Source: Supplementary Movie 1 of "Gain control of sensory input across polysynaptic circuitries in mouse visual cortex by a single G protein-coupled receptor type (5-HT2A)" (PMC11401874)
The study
The authors use a light-activated receptor, mouse melanopsin joined to the 5-HT2A C-terminus (mOpn4L-5-HT2A), to switch on the 5-HT2A pathway in chosen cortical neurons, and ask how this alters network activity.

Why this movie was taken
It belongs to the slice tests of the optogenetic tool. A 250 µm coronal slice containing primary visual cortex (V1), from a NEX-Cre mouse, expresses mOpn4L-mCherry-5-HT2A and the calcium sensor GCaMP in pyramidal neurons. Green is taken to be GCaMP, brighter when calcium rises; mCherry is not shown. Two-photon imaging, 965 nm laser, 16x objective. This is the control recorded at the beginning of an experiment, without drugs but with the same timeline as the drug conditions; the tool is light-activated during the 3 min recording. The printed clock runs from 0.00 to 180.31, apparently seconds, over 248 frames (about 0.73 s each). No scale bar. The paper does not identify the straight bright bar.

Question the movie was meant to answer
Does calcium in the neurons change during the recording without drugs, and if so, in which cells and when?

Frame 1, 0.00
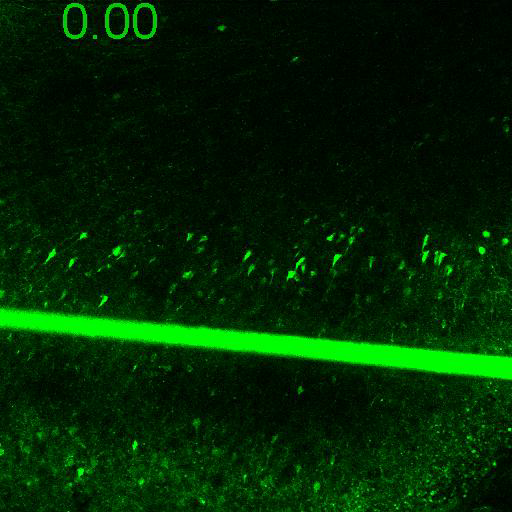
The system is a living slice of mouse visual cortex in which pyramidal neurons carry both the light-activated receptor and the calcium sensor GCaMP. Pyramidal cells are the excitatory neurons of cortex, and calcium enters them through voltage-gated channels when they fire. Native 5-HT2A couples mainly to Gq, and the melanopsin chimera is designed to drive the same pathway with light: phospholipase C makes IP3, which releases calcium from the endoplasmic reticulum, and excitability can also change. The recording asks whether either source raises somatic calcium without drugs.

At the start, scattered neurons form two populations: a band of sharply outlined, often tapering somata, and a second, more diffuse population amid speckled neuropil. Between them lies a cell-poor zone crossed by the bar, possibly a thread holding the slice down. Several tapering processes, probably apical dendrites, point toward the speckled population, suggesting that the pia lies that way and that the sharp band is a deep layer, probably layer 5 or 6.

Some somata are already bright while many neighbours are faint. One frame cannot separate high resting calcium from strong GCaMP expression, and a few rounded, evenly filled cells may be damaged and calcium-loaded. This mixed pattern is therefore only the baseline; activity requires a change within the same cell.

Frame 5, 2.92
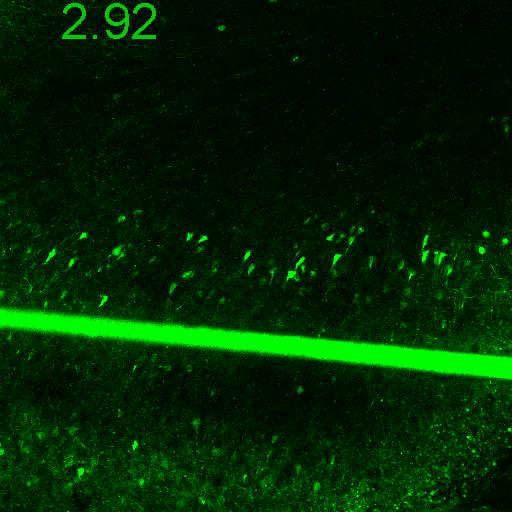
A group of deep-layer pyramidal neurons now begins to raise calcium, about two seconds into the recording. Two well-separated somata in the sharp band are faint through 1.46, brighten within a single frame at 2.19 and stay bright at 2.92: a tapering cell near the bar and a cell at the band's far edge. At least three more band somata are rising by 2.92, one of them beside a steady neighbour. Because adjacent cells hold their level, a focus shift is unlikely.

A rise within about 0.7 s fits a short burst of spikes opening voltage-gated calcium channels. GCaMP would then stay bright while calcium is cleared and the sensor unbinds. Release from stores through IP3 usually builds more slowly but cannot be excluded. Several distant cells starting within about a second of each other hint at a shared trigger, perhaps light reaching the receptor, although the frames do not mark light onset. The already bright cells, including the rounded ones, stay steady, and the diffuse population shows at most a single-frame flicker at its bar-facing margin.

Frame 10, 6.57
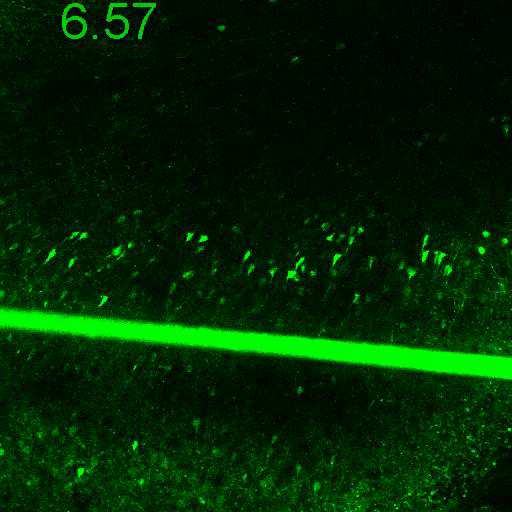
The deep-layer pyramidal neurons are recruited as a loose wave: by 6.57 at least fourteen band somata have begun a calcium rise within about five seconds. At about 4.38 three widely separated cells are brightening, one at an end of the band, one at its deep edge and one near the bar. Another soma starts around 5.11 and another, beside a steady bright cell, at 6.57. The earliest cells, at the bar and at the band's far edge, are already dimmer at 3.65 and faint by the end. Most peaks fall between about 4 and 7 s, and single cells fall to half their rise in roughly 0.7 to 6 s.

Fast onset and decline over a few seconds fit spike bursts followed by calcium extrusion, reuptake and GCaMP unbinding. The spread of onsets argues against one synchronous network burst, but such close bunching of distant cells suggests a common trigger. The receptor is a good candidate: in cultured cells and retina, two-photon light at 900–1000 nm, which includes this laser's wavelength, can activate melanopsin and raise calcium (PMC11974792). Spread through synapses is also possible, and light onset is not marked here.

The wave also touches other tissue: one soma deep in the diffuse population rises from about 5.1, and a faint soma appears around 5.11 in the sparsely labelled tissue beyond the band.

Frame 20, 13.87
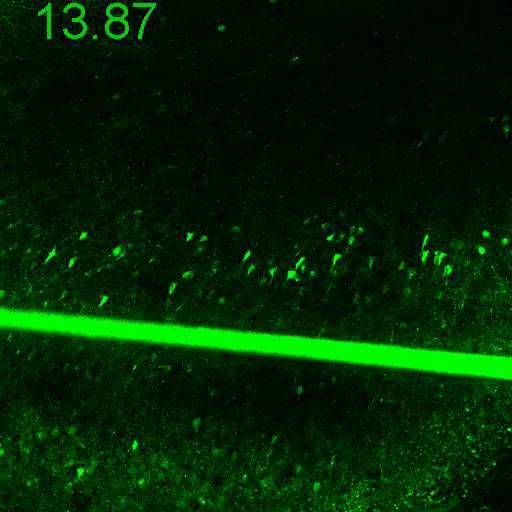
The early calcium wave in the deep layer now subsides, and almost no new cells join it. The soma that lit up beside a steady bright cell at 6.57 is already faint at 8.03, the cell near the bar and the faint soma beyond the band have faded by 13.87, and most others are back near their starting level. A few fade late: one deep band soma peaks only around 10, and a tapering soma farther along the band stays raised to 13.87. Cells that rose together and recovered over several seconds fit a brief shared drive followed by calcium clearance.

One cell moves the other way. The tapering cell on the deep side of the bar, probably the one active at 2.19, is faint at 8.03, jumps at 9.49 and is still raised at 10.22. It is dim at 11.68 and bright again at 12.41 and 13.87. The base of its process brightens with the soma, consistent with calcium entry as spikes travel back into the apical dendrite, but farther out the change is slight. The fall and return within about two seconds favour separate spike bursts over one prolonged release from stores, though IP3-driven oscillations remain possible.

Unchanged neighbours argue against focus drift. The soma that responded in the diffuse population is also recovering.

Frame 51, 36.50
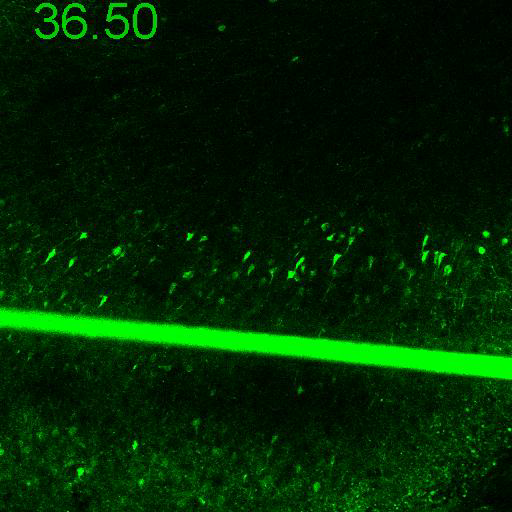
The deep layer settles into sparse, independent activity after the early wave. The most active cell peaks and then quietens: the tapering cell on the deep side of the bar is at its brightest around 17.52, weaker at 21.17, partly recovered at 22.6–24.8, then flickers downward to a faint outline by 36.50. This uneven decline suggests that its bursts became smaller or rarer while pumps cleared the calcium.

Other cells keep their own schedules. A band soma silent until about 20 starts to flicker from 21 and is clearly raised from about 28. The cell at the end of the band that fired near 4.4 fires again briefly at 26.3. At the bar-facing margin of the diffuse population a small soma lights up at 21.17, stays bright to about 25.6 and is gone by 28.5, so activity is not confined to the deep layer.

A slower process also begins: a few band somata that were bright from the start lose signal gradually after about 20. Most equally bright neighbours hold their level, so general bleaching or focus drift is unlikely. Slow recovery from raised calcium is more probable. No population-wide rise is visible in this interval.

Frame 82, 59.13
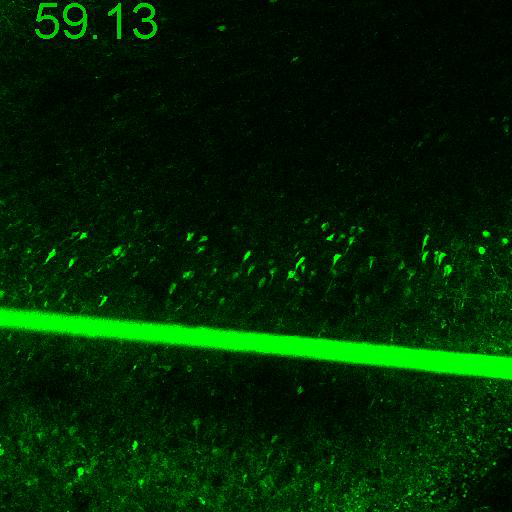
The deep-layer pyramidal neurons keep firing in sparse, unsynchronised bursts, and the cell that had quietened becomes active again. The tapering neuron on the deep side of the bar sinks further at 40.15 and 43.80, then flickers upward: it is bright at 48.18, dim at 49.6–50.4, bright at 53.3, dim at 55.48 and moderate at 59.13. Its recovery shows that the earlier loss was not bleaching or cell death. Swings within one or two frames fit rapid, repeated spike bursts, with single bursts barely resolved at this frame rate.

A second cell enters a different mode. A soma just below a steady bright pair, not distinct at 36.50, climbs unevenly from about 40 and holds a high level from 48 through 59.13, as sustained firing or slow clearance would produce. Another lights up beside a steady bright cell by 59.13, and a soma between the bar and the diffuse population's edge rises briefly around 44–45.

The few initially bright band somata continue their slow decline while most neighbours hold their level. There is no network-wide response in this interval, and spontaneous firing cannot be separated from receptor-driven excitability.

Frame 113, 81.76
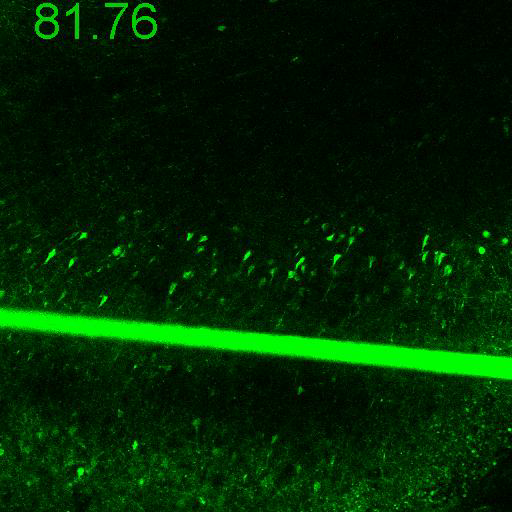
The most active deep-layer pyramidal neuron enters another high-calcium episode while the rest of the network stays quiet. The tapering cell on the deep side of the bar is raised from about 61, dips at 62.78, is bright from 70.08 through 79 with a clear dip at 75.2, then slips back by 81.76. This is at least its third episode, after those around 10–25 and 48–58. Closely spaced spike bursts that outpace clearance could build such a plateau, and the dips within it support separate bursts, although IP3-driven oscillations remain possible.

Other cells change on their own schedules. The small soma at the bar-facing margin of the diffuse population that was active at 21 lights up again at 76.6 and stays raised to about 83, so it is a recurrently active cell. Another soma near the slice edge rises briefly around 61, and the soma below the steady pair holds its long plateau. The ring-shaped soma at the band's deep edge flickers between two levels without a lasting change. Most neighbours hold steady, so these look like single-cell changes, not a coordinated response that could be assigned to the receptor.

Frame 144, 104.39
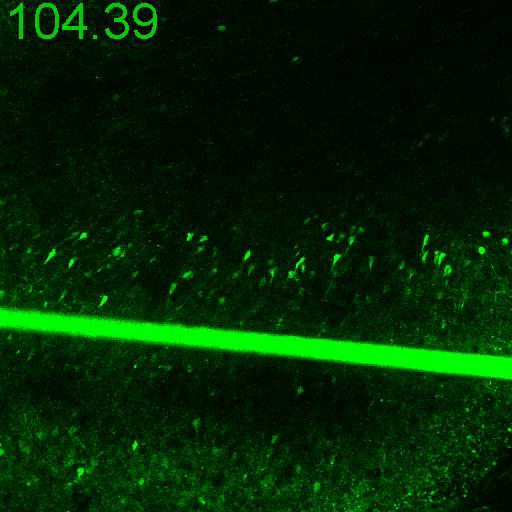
The most active deep-layer pyramidal neuron leaves its long high-calcium episode and returns to short bursts. The tapering cell on the deep side of the bar falls to its low level by 84.7 and again by 89.06, jumps at 89.8, is raised at 93–94, low at 95, and bright again at 100.74–101.5 and 104.39. Swings this large within one or two frames favour rapid spike bursts with clearance between them, although IP3-driven oscillations are not excluded.

A small coordinated event occurs at one end of the band. At 94.9 the cell that fired at 4.4 and 26 brightens abruptly, and a second profile nearer the bar rises in the same frame. Both recover within about two frames. Shared input or a connection between the two could produce this, and the second profile might be a cell or a thick process.

Elsewhere, a soma between the band and the bar becomes distinct by 93.44 and remains visible, its longer elevation fitting repeated firing or slower clearance. The small soma at the margin of the diffuse population has faded by 85. The slow decline of a few initially bright band somata is levelling off. Calcium signalling remains sparse, with no visible network-wide response in this interval.

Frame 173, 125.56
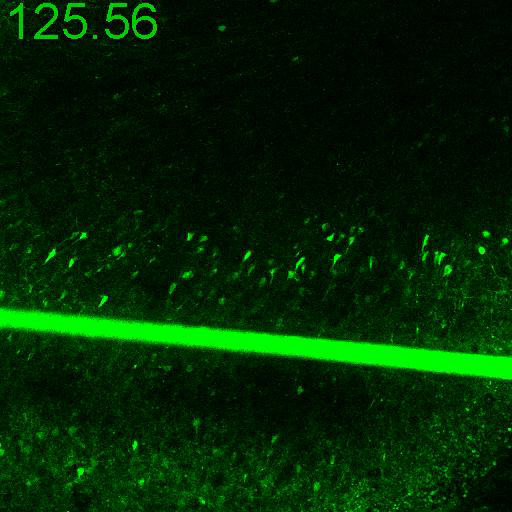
The most active deep-layer pyramidal neuron keeps flickering at a moderate level while the surrounding network stays quiet. The tapering cell on the deep side of the bar holds its level from 104.39 through 108.04, drops at 108.8, and alternates between dim, as at 111.69, and brighter, as at 115.34, through 125.56. The repeated swings fit small spike bursts followed by clearance, with no long episode in this interval.

Other cells act separately. The cell at the end of the band fires again for a single frame at 113.9, this time without its partner. A soma beside the bar toward the other end of the band lights up at 124.1–124.8 and is still bright at 125.56. A tapering soma farther along the band, already bright, rises slowly over the second half of the interval. The initially bright somata that had declined now hold a lower, stable level.

These cells share no common rise, so this interval gives no sign of the slow population ramp that sustained Gq signalling and store release might produce. The receptor could still be changing excitability without a visible somatic signal, and cells near the top of the display range may hide small rises.

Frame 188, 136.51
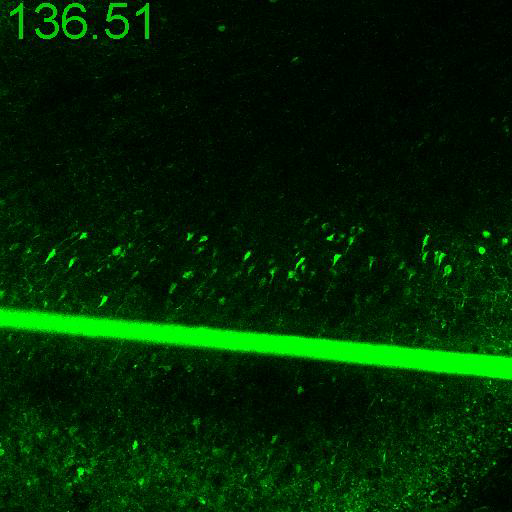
The most active deep-layer pyramidal neuron continues to burst at a moderate level, while the network around it shows no shared calcium rise. The tapering cell on the deep side of the bar slips to dim by 129.21, brightens abruptly at 131.40, and then alternates frame by frame between moderate and low through 136.51. Its peaks come about two seconds apart, close to the limit of the frame rate, so the cell is probably bursting irregularly and faster than these frames can follow.

Activity also appears beyond the bar. A small soma in the cell-poor zone lights up at 132.1 and fades over about three seconds, as one short burst would. The recurrently active soma at the margin of the diffuse population starts flickering from about 131. The soma beside the bar that lit up at 124 has faded most of the way to its resting level.

Small opposite changes among somata at the band's deep edge are within their usual flicker. Events in separate cells at separate times argue against a common drive here, and a receptor effect in this interval remains unresolved.

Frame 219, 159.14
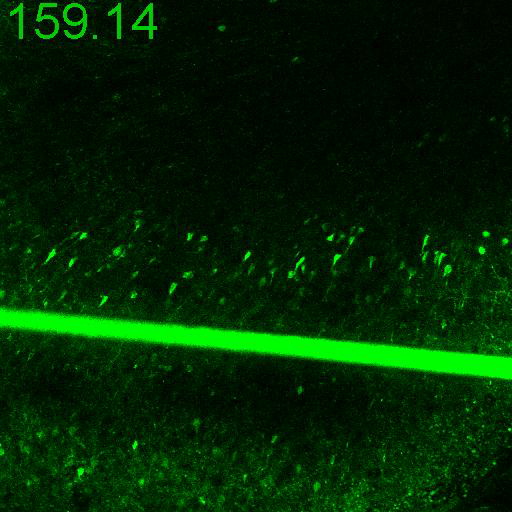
Several deep-layer pyramidal neurons become active within this interval, more than at any time since the opening wave, though at different moments. The tapering cell on the deep side of the bar is raised from about 138, weaker at 144–146, then strong from 147.46 through 159.14 with brief dips. As at 70–79, closely spaced bursts probably bring calcium in faster than pumps clear it, although IP3-driven release could add to the plateau.

A tapering soma at the band's deep edge, dark until 144.5, flickers on at 145.3 and is steadily bright from about 148. A small soma between the band and the bar switches on within one frame at 152.6 and stays bright through 159.14. A third, farther along the band, brightens at 148.2, peaks at 151 and recovers by about 155. Over the same period some other band somata become fainter.

The two cells that stay on behave unlike those of the opening wave, which recovered in seconds. Sustained firing, lasting store release or slow calcium loading could each hold the signal up. Most neighbours keep their level, and the diffuse population shows only small single-cell changes. The onsets are spread over more than ten seconds, so they do not form a network event and cannot be assigned to the receptor.

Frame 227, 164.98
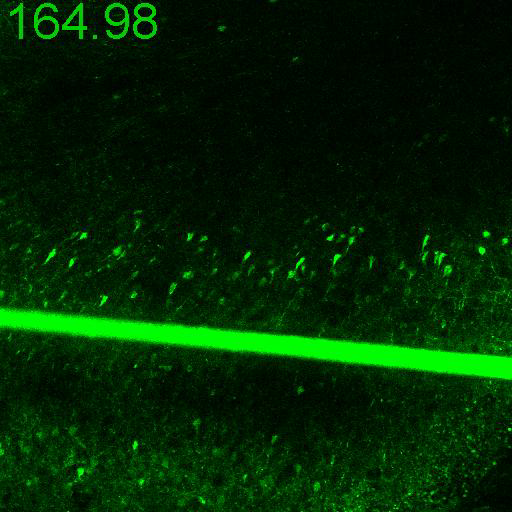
The most active deep-layer pyramidal neuron drops out of its long high-calcium episode and falls back to small, incomplete rises, so spike-driven calcium entry has probably become weaker or less frequent than clearance. The tapering cell on the deep side of the bar is still bright at 159.87, but dim by 161.33. It partly recovers at 162.06, dims again at 162.79, and regains a moderate level by 164.98. The moderately bright soma now has a darker centre, probably the nucleus, from which many GCaMP variants are excluded; that suggests an intact cell rather than a calcium-loaded, dying one.

At the end of the band the pair that brightened together at 94.9 does so again. The cell farther from the bar peaks at 160.6 and is back down by 162, while the profile nearer the bar peaks over 160.6–162.1 and clears more slowly. Their different decays suggest two separate sources of calcium that share input or are connected, rather than one cell and its own process.

The two somata that had recently switched on remain bright. Most other cells and the diffuse population hold their level, so the network still shows no shared response attributable to the receptor.

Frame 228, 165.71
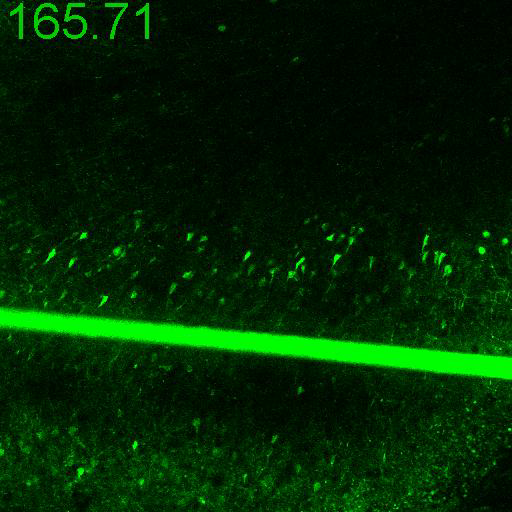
The deep layer shows no clear new event in this single 0.73 s step. The tapering cell on the deep side of the bar loses part of its moderate signal but remains visible, while the bright somata on either side hold their level. Calcium clearance and GCaMP unbinding could produce a partial fall this fast if firing has paused, but a step of this size is within the flicker it has shown since 161, so it does not tell us whether bursting is weakening. The dark centre noted at 164.98 is now less distinct, so the inference about its nucleus rests mainly on that frame.

A soma at the band's deep edge is also dimmer, though two cells dipping in one frame could be coincidence. The two somata that switched on between 145 and 153 stay bright. The diffuse population shows no clear event, and there is still no shared rise attributable to the receptor.

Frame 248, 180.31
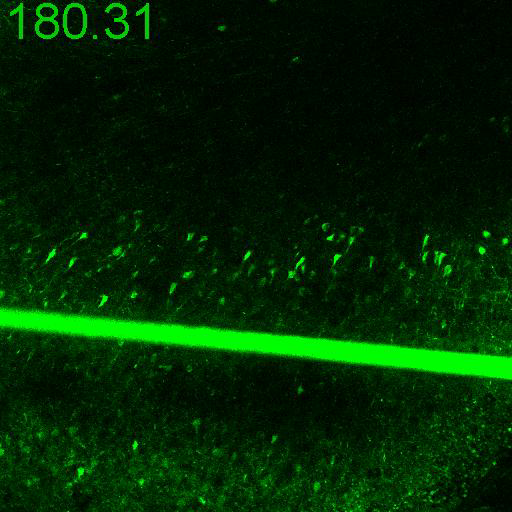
The most active deep-layer pyramidal neuron starts another high-calcium episode and is still bursting when the recording ends. The tapering cell on the deep side of the bar is bright almost continuously from about 167 to 174, with a slight dip at 170.82, then swings between bright at 177.4, dim at 178.12 and moderate at 180.31. These swings fit renewed spike bursts with clearance between them, so the weakening after 160 was only a lull.

The small soma between the band and the bar that switched on at 152.6 dims to about half of its rise around 171–172 and is fully bright again by 179.6. That recovery shows its calcium is still regulated, which fits sustained but varying firing better than irreversible damage. A new cell just beyond the bar rises from about 174, peaks at 177.4 and is still raised at the end. Bright neighbours hold their level.

Over three minutes, then, somatic calcium did change without drugs, mostly in the deep layer. It began with a wave of at least fourteen cells in the first seven seconds and continued as scattered single-cell activity. Apart from a 5–10% drift in diffuse signal beside the bar, no shared ramp followed. With light onset unmarked and no unstimulated comparison, spontaneous firing and receptor-driven excitation cannot be fully separated in this movie, but the bunched start makes a response to light plausible.

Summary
Pyramidal neurons in this visual cortex slice carry a light-activated receptor built to drive the Gq pathway, and GCaMP, which reports calcium from spike-opened channels or internal stores. The recording opens with a wave: at least fourteen somata in the sharp band, probably layer 5 or 6, begin a rise within about five seconds, mostly peak at 4–7 s and largely recover by 14. Sparse, unsynchronised activity follows. One tapering cell on the deep side of the bar flickers from frame to frame throughout, with high episodes around 10–25, 61–83, 138–160 and 167–174. A few band somata bright at the start decline slowly between about 20 and 100 and then level off, while most hold steady. Late in the recording, two somata switch on at about 145 and 152.6 and stay raised. A small soma at the margin of the diffuse population is active at 21–27, 77–83 and after 131.

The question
Calcium does change without drugs, and the timing is not random. The clearest change is the opening wave: with each cell's timing shuffled, about one deep cell would be expected to start in that window, against fourteen seen. Later changes are single cells at mostly unrelated times, except that two profiles at one end of the band rise together at 94.9 and 160.6. The diffuse population changes little. The wave fits a response to the start of illumination, since two-photon light at 900–1000 nm can activate melanopsin (PMC11974792). The paper's companion movies agree: the control at the end of an experiment opens with a similar wave, several cells still rise early with TTX and CNQX, and almost none do with U73122, a phospholipase C blocker. Each is one recording of a different field, light onset is unmarked, and no slice lacks the receptor or light, so this supports a receptor effect without proving it.

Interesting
1. The opening wave may begin with phospholipase C and IP3 rather than with network firing, because early rises survive TTX and CNQX in the companion movie. Spikes may still amplify it here. I am confident of the wave and moderately confident of a light trigger, less so of the pathway. Slices with GCaMP alone, a delayed light onset, and store depletion with thapsigargin would test it.

2. The tapering neuron swings within one or two frames, with peaks about two seconds apart, near the sampling limit, and also builds plateaus of ten seconds or more. In prefrontal layer 5 neurons held near threshold with synapses blocked, a 5-HT2A agonist induced recurrent bursting at about 1.4 Hz (PMC4098732), too fast to resolve here. I am confident of the flicker, not of its mechanism. Faster imaging with patch recording, then TTX, would help.

3. Two somata switch on late and stay raised, unlike the seconds-long transients of the wave. The one that started at 152.6 later dips and recovers, which argues against simple damage. Sustained firing or lasting Gq signalling are both possible, and my confidence in either is low. A viability dye and longer recordings would test this. The concentration of events in the deep band could reflect excitability, expression or contrast, and mCherry measurement would help decide.

